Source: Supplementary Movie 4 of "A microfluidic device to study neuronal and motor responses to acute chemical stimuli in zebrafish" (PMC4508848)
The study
The authors build a microfluidic chip that delivers brief chemical pulses to the face of a zebrafish larva held in agarose, while neurons are imaged by two-photon microscopy and the tail is filmed from below.

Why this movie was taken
To record neurons and tail together during 300 ms pulses of citric acid (sour). The larva is 6-7 days old, expresses the calcium indicator GCaMP3 in neurons (HuC promoter), and has its mouth and tail freed from agarose. Top left: one optical section, grey fluorescence with normalised activity ΔF/Fσ overlaid (colour scale 1 to 10; scale bar 50 µm); the study's gustatory recordings are of the vagal lobe. Top right: tail with a magenta line. Bottom: activity averaged over all neurons (yellow, left axis) and tail angle in degrees (magenta, right axis) against time in s. Grey bars mark pulses, stated at 18, 33, 48, 63 and 78 s (the first is drawn near 19 s). Methods give about 1.95 images/s for neurons and 120 Hz for the tail. The file ends with a credits screen.

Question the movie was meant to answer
What do the imaged neurons and the tail do before, during and after each citric acid pulse, and how do the two records relate in time?

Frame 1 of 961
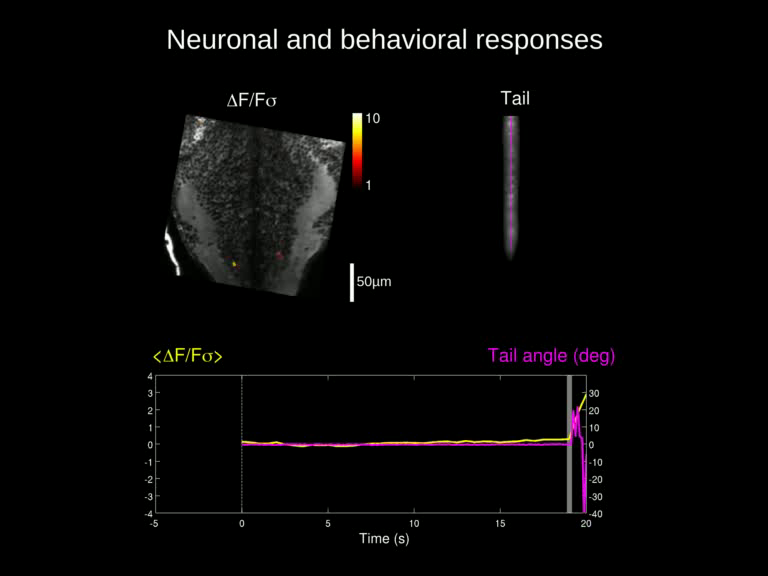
The larva's hindbrain, which turns chemical signals from the face into movement, is seen here in one optical section. Neurons pack tightly on both sides of the midline, each a ring of GCaMP3-filled cytoplasm around a darker nucleus. Smoother lateral bands are probably neuropil, where axons and dendrites meet. In fish generally, taste buds of the mouth and pharynx send sour signals through cranial nerves to hindbrain centres such as the vagal lobe, while acid can also excite trigeminal irritant-sensing fibres. Descending neurons then drive spinal motor circuits, which bend the tail by contracting muscle on alternate sides. Brief citric acid pulses will test how this pathway links sensation to action.

At time zero, before any acid, the system is at rest. The tail is straight and only a few caudal cells flanking the midline exceed the activity threshold, probably spontaneous firing. Their calcium barely affects the population mean, near 0.1. The graph already shows what lies ahead: the tail holds near 0° and the mean creeps up to about 0.3 until the first pulse near 19 s, when both rise sharply. Neurons are sampled only about twice a second, and GCaMP3 reports calcium rather than spikes, so which comes first cannot be read directly from the curves.

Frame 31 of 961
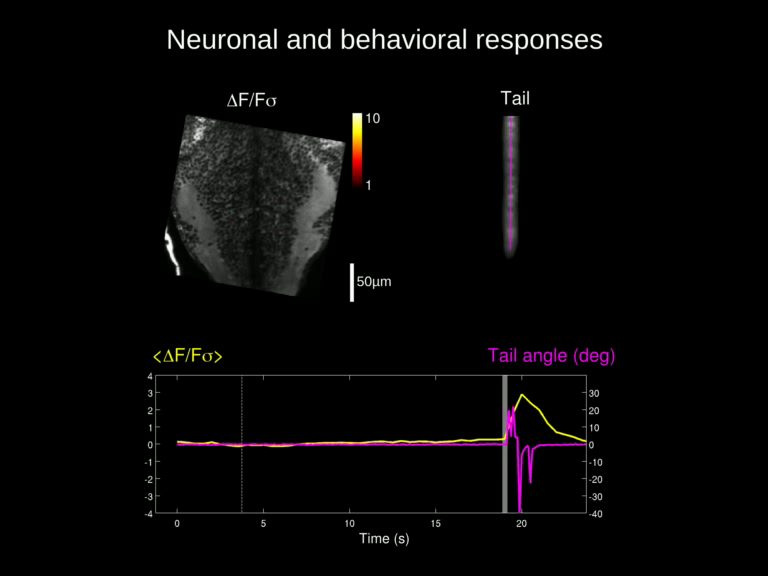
The hindbrain stays at rest before the acid arrives, with activity that is sparse and brief. The two caudal cell groups active at time zero fade over about a second. Around 1.5 s a few other caudal cells light up, and at 2 s weak rostral cells follow on both sides, the strongest near the lateral edge on one side, matching a tiny bump in the population mean. By 3.7 s almost no cell exceeds threshold and the mean is just below zero. The tail never bends, so this scattered firing, probably spontaneous, does not recruit the spinal swimming circuits.

The graph now reveals more of the first response ahead. After the pulse the tail flicks to about 20° one way, then to the 40° axis limit the other way, and is still by about 21 s. The neuronal mean peaks near 2.9 at 20 s, halves by about 21.4 s, and is still about 0.2 at 23.7 s, where the visible record ends. Slow GCaMP3 decay could account for much of that lag, since its fluorescence takes about 1 s to halve after short spike trains in cultured neurons (PMC3589694); continued firing after the movement could account for the rest.

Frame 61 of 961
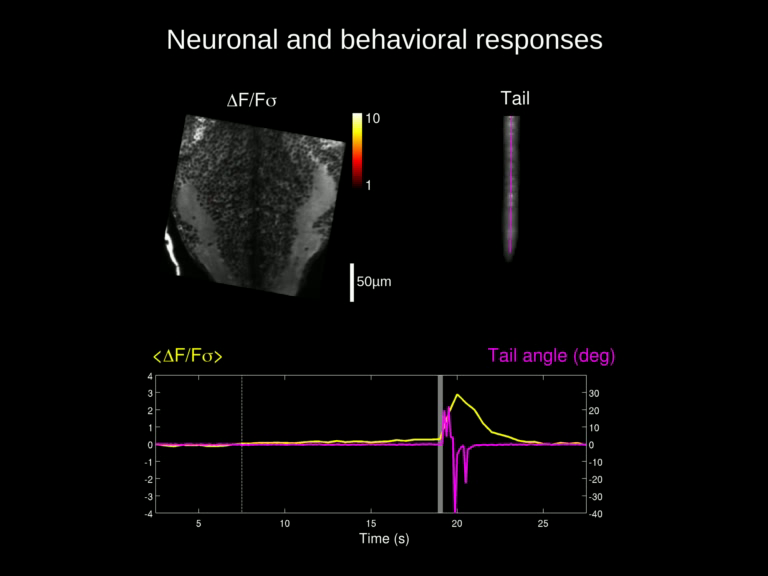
The hindbrain stays at rest from about 3.7 to 7.5 s, with no acid yet delivered. Almost no cell rises above the activity threshold, and the population mean dips slightly below zero and returns to it, a change too small to treat as a response. The tail stays straight, so the spinal circuits remain unrecruited. This quiet stretch gives a clean baseline: neither the neurons nor the tail produces anything like the coming response without a stimulus.

The graph now shows the end of that first response. The mean falls steeply until about 22 s, then more slowly, reaching zero only near 25 s, while the tail remains still from about 21 s. The mean settles below the roughly 0.3 it holds just before the pulse, so the slow rise leading up to the acid does not persist as a one-way drift. Its cause, perhaps spontaneous activity or a slight early exposure, cannot be told from the mean.

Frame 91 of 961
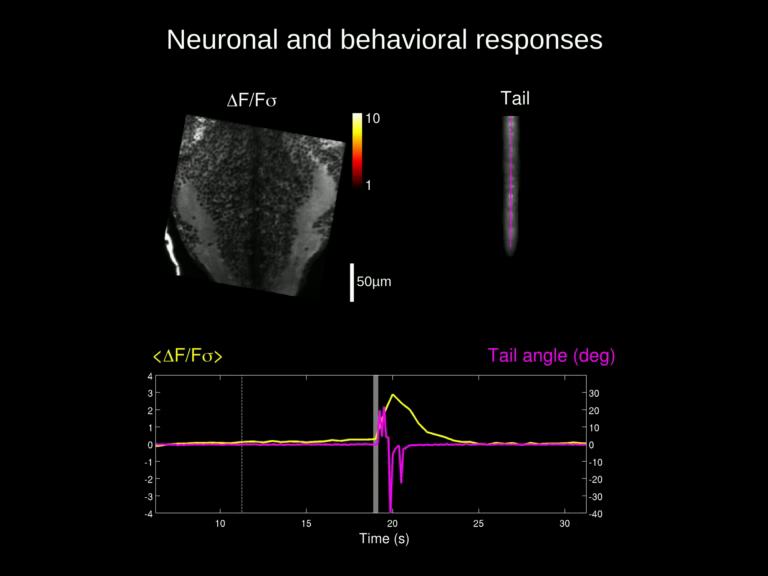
The hindbrain remains at rest up to about 11.3 s, but its mean activity edges from near zero to roughly 0.15. No distinct group of cells lights up to explain this; at most a few, such as one near the rostral lateral edge, barely cross threshold. The rise is therefore probably spread thinly over many neurons as weak spontaneous activity or baseline drift, and it is far smaller than the coming response. The tail stays straight, so this change does not engage the swimming circuits.

The graph shows that the coming movement is not a regular left-right swim: the tail makes two bends of about 20° to one side, then a large bend to the other that reaches the 40° axis limit, and a smaller one of about 22° to that same side. That pattern suggests vigorous turning or struggling, perhaps aversive. Afterwards both records stay near baseline to about 31 s, suggesting the response ends without a further bout.

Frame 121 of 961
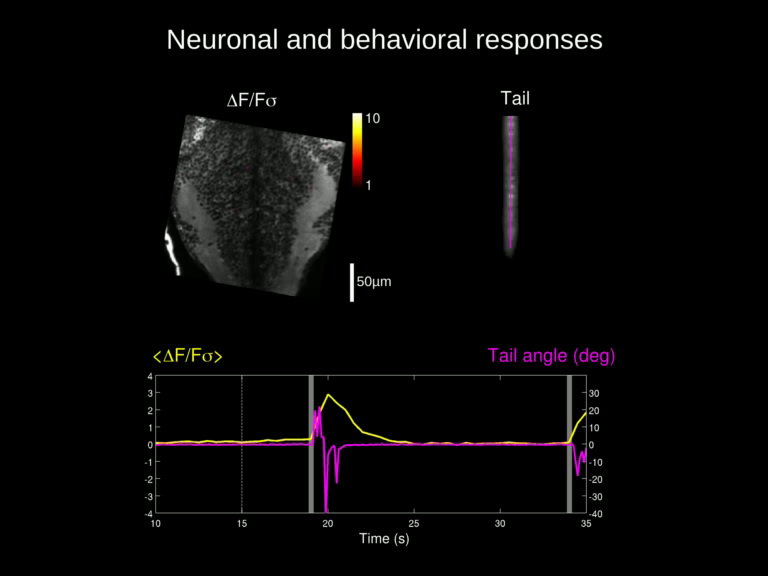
The hindbrain stays at rest to 15 s, with the population mean holding near 0.1 to 0.2 and the tail straight. A few scattered cells barely cross threshold, among them one or two close to the lateral neuropil, but no group fires together, so this weak activity, probably spontaneous, still does not engage the swimming circuits.

The graph now reaches the second pulse, drawn near 34 s, and shows that the response can be triggered again. From a flat baseline, the mean climbs to about 1.8 by 35 s, while the tail first bends about 18° toward the side opposite its first bends after pulse one. The acid therefore does not dictate a fixed bend direction; left-right balance in the motor circuits may vary between trials. The mean also shows no comparable slow rise before this pulse, so the earlier creep to 0.3 is not a regular prelude to stimulation and was more likely spontaneous activity or drift, though a one-off leak of acid remains possible.

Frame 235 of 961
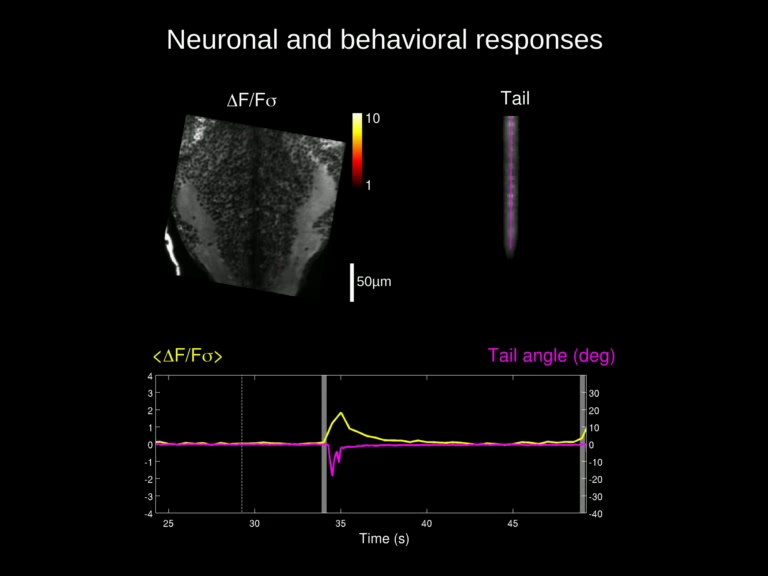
The first acid pulse recruits hindbrain neurons widely on both sides of the midline within about a second. At 19.0 s, with the tail still straight, only a few mostly caudal cells cross threshold. By 19.5 s, as the tail bends, active cells stretch from rostral to caudal, most densely and strongly in one rostral lateral cluster; its counterpart across the midline catches up about half a second later, and roughly 140 to 160 cells are active at the 20 s peak. The one-sided lead suggests that acid arrives unevenly or drives one side more strongly. The early caudal cells are weaker evidence of order, because scanning one section takes about half a second. Such breadth suggests that taste or irritant input is joined by motor and movement-feedback activity, though the anatomical image is a fixed reference, so false signal from tissue shift cannot be checked.

By 22 s the tail has been straight for about a second and most cells have dropped out, yet rostral groups on both sides stay active. Movement alone therefore does not explain their signal; prolonged firing or slow GCaMP3 decay from a strong start could. By 24.5 s the network is nearly silent, and it remains at rest at 29 s.

The graph shows the second response is smaller in both records: the mean peaks at 1.8 and the tail makes only two bends, of about 18° and 10°. This could reflect adaptation, or less movement contributing less neuronal activity. As the third pulse arrives, the mean starts rising with the tail still straight.

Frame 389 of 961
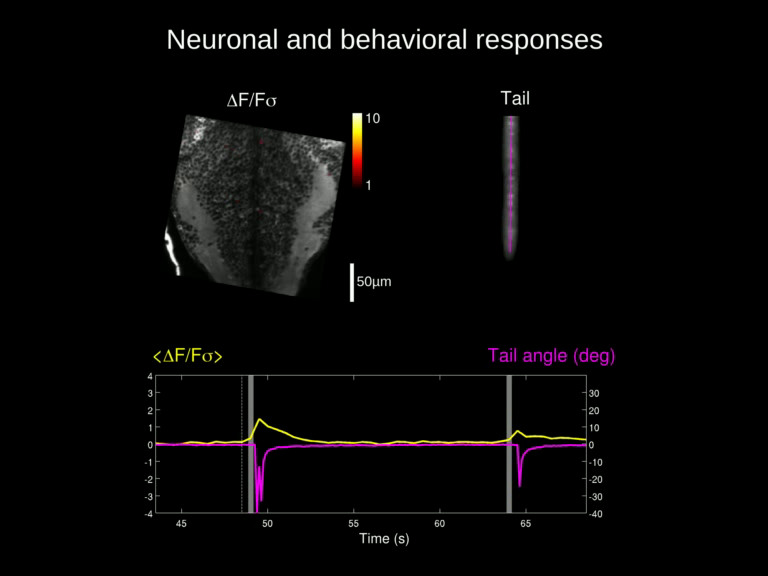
The second acid pulse again recruits neurons across the whole section, but fewer and more weakly than the first, about 110 to 120 cells at the 35 s peak. The same rostral lateral group leads, strongly active at 34.5 s as the tail makes its 18° bend; the rostral group across the midline follows by 35 s, with scattered caudal cells and a compact column beside the midline on the leading side. That side leads after both pulses although the first bend reverses, so it does not set the direction of movement. By 36 s activity is confined mainly to the rostral groups, in largely the same cells as at this stage of pulse one, which makes them a consistent part of the response. They are silent by about 38.5 s, and by 48.5 s only scattered cells cross threshold.

The graph shows the mean response shrinking over the first four pulses, to about 1.5 after the third and 0.8 after the fourth. Bending does not follow that decline: pulse three drives the tail to the 40° limit, then into a second bend of about 33° to the same side, and pulse four gives one bend of about 24°. This weakens the idea that less movement explained the smaller second response, and favours adaptation, though bleaching may contribute. After pulse four the mean rises as, or just before, the tail bends, consistent with a sensory component. Bends since pulse two go to one side, suggesting a bias.

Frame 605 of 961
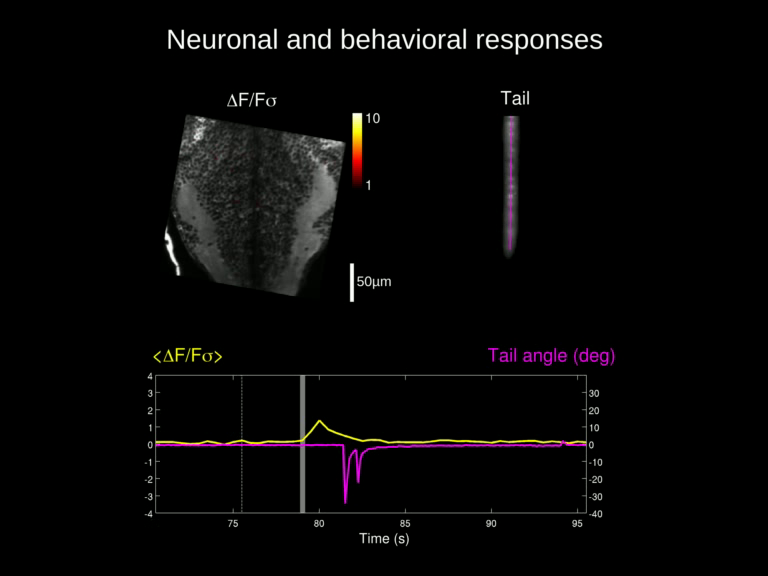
The third and fourth acid pulses each recruit fewer hindbrain neurons than the one before, and the same rostral lateral group leads. At 49.5 s, during the strong third-pulse bends, about 85 to 90 cells are active, mostly on the leading side, from the rostral group to the midline column and caudal cells; the rostral group across the midline joins by 50 s. Pulse four recruits only about 60 to 65 cells, hardly any of them caudal. Its bend is nevertheless larger than pulse two's, so caudal activity does not simply report movement. At 64.5 s the mean is already at its peak while the tail is only about to bend, so activity probably leads movement here, though by less than one neuronal image. The opposite rostral group is strongest near 65.5 s, which helps hold the mean near 0.4 after the peak. Both groups fade by 68 s, and the network is at rest at 75.5 s.

The graph ahead separates sensation from movement. After pulse five the mean peaks near 1.4 at 80 s, yet the tail first bends at about 81.5 s, to 34° and then 22°, while the mean keeps falling. The initial activity is therefore not movement feedback or bend artefact, and is probably sensory, with a variable delay before a motor command. The rebound from 0.8 to 1.4 ends the decline of the first four pulses: adaptation or bleaching alone cannot explain the response sizes.

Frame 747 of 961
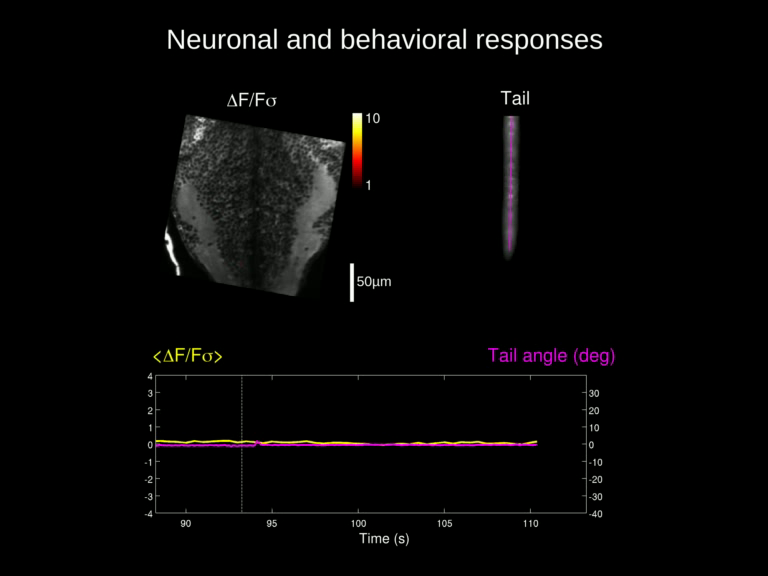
The fifth acid pulse again starts in the leading rostral lateral group, active by 79.5 s, and peaks at 80 s with about 75 to 80 cells: rostral groups on both sides and the column beside the midline on the leading side, here at its strongest. The tail stays straight until about 81.4 s, and the column is silent by 81 s, so it reports neither tail movement nor feedback from it. It could carry sensory drive, preparation for movement, or commands to the jaw, gills or fins, which are not filmed. The rostral groups are fading when the tail makes its 34° bend, about 2.5 s after the pulse. Neither bend brings a clear second rise in the mean; only one cell lateral to the neuropil, already weakly active at 81 s, is strongest near 82 s. This weakens the suggestion that movement and its feedback explain the breadth of the first response. The delay outlasts the 300 ms pulse, suggesting lingering acid or a persistent state in circuits that trigger movement, perhaps outside this section.

By 84.5 s the network is nearly silent, and it stays at rest to 93 s, apart from brief caudal activity at 92 s that includes cells active at time zero. The graph then shows only a roughly 2° tail twitch near 94 s and flat records to 110 s. Large bends thus occur only after pulses, making the late one probably stimulus-evoked; in another larva of this study, a bout of about 45° also came roughly 2 s after a pulse, following an earlier evoked bout.

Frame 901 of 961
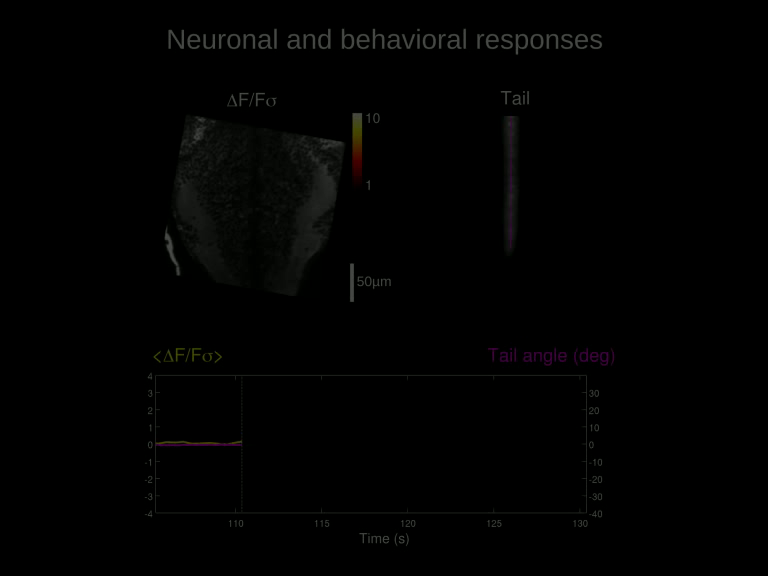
The hindbrain and tail stay at rest from 93 to 110 s, more than 30 s after the last pulse and about twice the gap between pulses. The population mean holds between about 0 and 0.2, and only isolated cells, such as one near the caudal midline around 99 s, barely cross threshold. At 110 s the two caudal sites active at time zero light up together again with the tail still, which marks them as spontaneously active. The rostral groups do not reactivate, so the pulses leave no visible lasting excitation. The roughly 2° twitch near 94 s brings no clear rise in the mean, so it is probably spontaneous; another larva of this study makes twitches of up to about 5° before any pulse. The final darkening is the film's fade-out, not lost GCaMP3 signal.

Across the recording, every pulse raises neuronal activity and is followed by bending, but with variable size and delay. This fits a sensory response that triggers movement without fixing its form. Without a plain-water pulse here, a response to the flow change cannot be excluded.

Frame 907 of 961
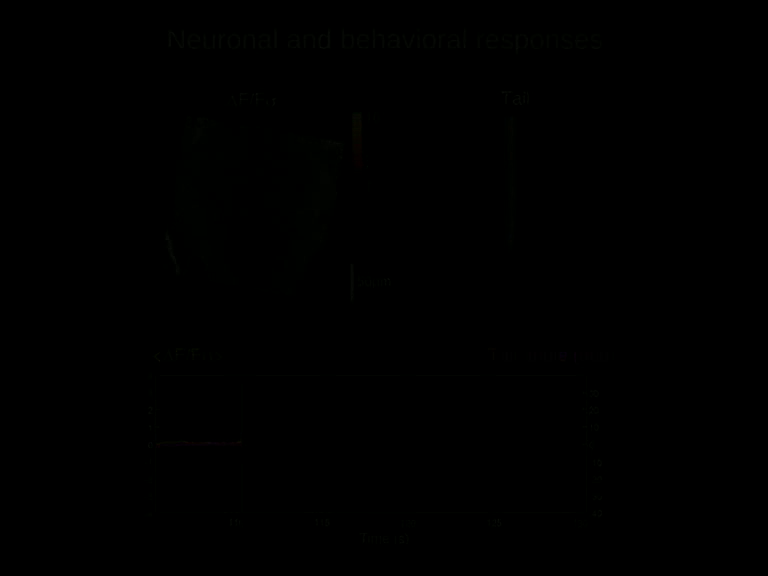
The hindbrain and tail show no new activity here. The time cursor stays near 110.4 s while the film fades to black, so the loss of brightness is not a fall in GCaMP3 signal or neuronal calcium. The last readable state is rest, with the population mean near 0.1 and the tail straight at about 0°.

The larva therefore ends the recording much as it began, with a quiet hindbrain and unrecruited swimming circuits, despite five pulses. Each response was transient, and neither record shows lasting excitation. The fifth pulse remains the best evidence on order, because the neurons respond before the tail bends. This supports an initial sensory component, but one section and a population mean cannot show which cells, if any, pass the command to the spinal cord.

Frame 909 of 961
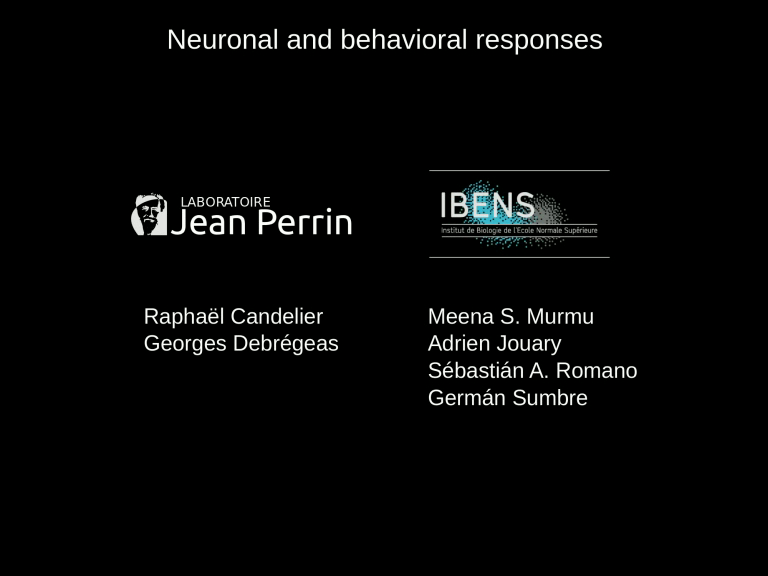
The larva is no longer shown: the recording has given way to the credits, so this interval carries no information about the hindbrain or tail. The last readable state is still rest at about 110.4 s, with quiet neurons and a straight tail.

The answer to the movie's question therefore rests on the five pulses. Before each one, the hindbrain is nearly silent and the tail still. After each, neuronal activity peaks within about a second and fades within several seconds, while the tail bends with variable strength, side and delay. Activity clearly leads the bend after pulse five, and probably after pulse four, which suggests that sensory drive comes first and that a separate, less predictable step, probably in premotor circuits, releases movement. In older, juvenile zebrafish, sour solutions drive neurons of the facial lobe, a neighbouring taste centre, and strong tail movement (PMC4671064), so taste is a plausible source. Whether the drive here is taste, irritation or flow remains open, as the movie includes no plain-water pulse.

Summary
The larva's hindbrain receives chemosensory signals from the face and mouth and can recruit spinal circuits that bend the tail. From 0 to 19 s this pathway rested: a few cells fired briefly and the tail stayed straight. Pulses drawn near 19, 34, 49, 64 and 79 s each raised population activity, with the mean peaking at about 2.9, 1.8, 1.5, 0.8 and 1.4, 0.5 to 1 s after the pulse. One rostral lateral group led every time, and the rostral group on the other side usually caught up about half a second later; these groups, in largely the same cells, were the last to fade. The first three pulses also recruited many caudal cells, the last two few. A column beside the midline, on the leading side, was strongest after pulse five. Each pulse was also followed by bending. The first bout switched sides and reached the 40° limit; later bouts bent to one side by about 18°, at least 40°, 24° and 34°. The last came at about 81.5 s, well after the neuronal peak. The mean took several seconds to fall, reflecting continued firing, slow GCaMP3 decay or both. From 93 to 110 s the system rested, apart from a roughly 2° twitch near 94 s and brief spontaneous firing.

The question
The movie answers it partly. What happens before, during and after pulses is clear: rest, then neuronal activity and bending after all five, then rest (frames 1, 91, 389 and 747, and the kymograph). Their order is clear for pulse five, when neurons peak near 80 s and the tail first bends about 1.4 s later (frames 641 to 653). Pulse four points the same way: the mean is at its peak at 64.5 s with the tail still straight (frame 517), though that lead is shorter than one neuronal image. For the first three pulses, roughly half-second sampling blurs the order. Bends may shift the tissue, which cannot be checked because the anatomical image is a fixed reference. The bars are drawn about 1 s later than the stated times, so absolute delays are uncertain. Without a plain-water pulse, taste, irritation and flow cannot be separated, and no command cells are identified.

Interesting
1. Mean activity does not predict movement. Pulse three gives a stronger bend than pulse two despite a lower peak, and pulse five's bend is late. A separate premotor threshold or internal state may release movement. I am moderately sure of the dissociation, less of the cause. Many trials with faster volumetric imaging and motor-nerve recording in paralysed larvae would test it.

2. The same rostral side leads after all five pulses, yet the first bend goes one way after pulse one and the other way afterwards, so the leading side does not set bend direction. Uneven delivery or a real left-right difference could cause the lead. After pulse four the later opposite group helps sustain a low plateau (about 0.4, still 0.3 near 68 s). I am fairly sure of the lead in this larva, not of its cause. Dye tracking at the face, and delivery from the other side, would test it.

3. After the first bout, all large bends go to one side, and after pulses two to five the tail's final return is slow. The larva may have a motor bias and lingering muscle tone, but uneven delivery or agarose mechanics could explain both; another larva of this study shows a similar slow return. My confidence is low. Reversing the delivery side, remounting, and recording muscle activity would distinguish these.

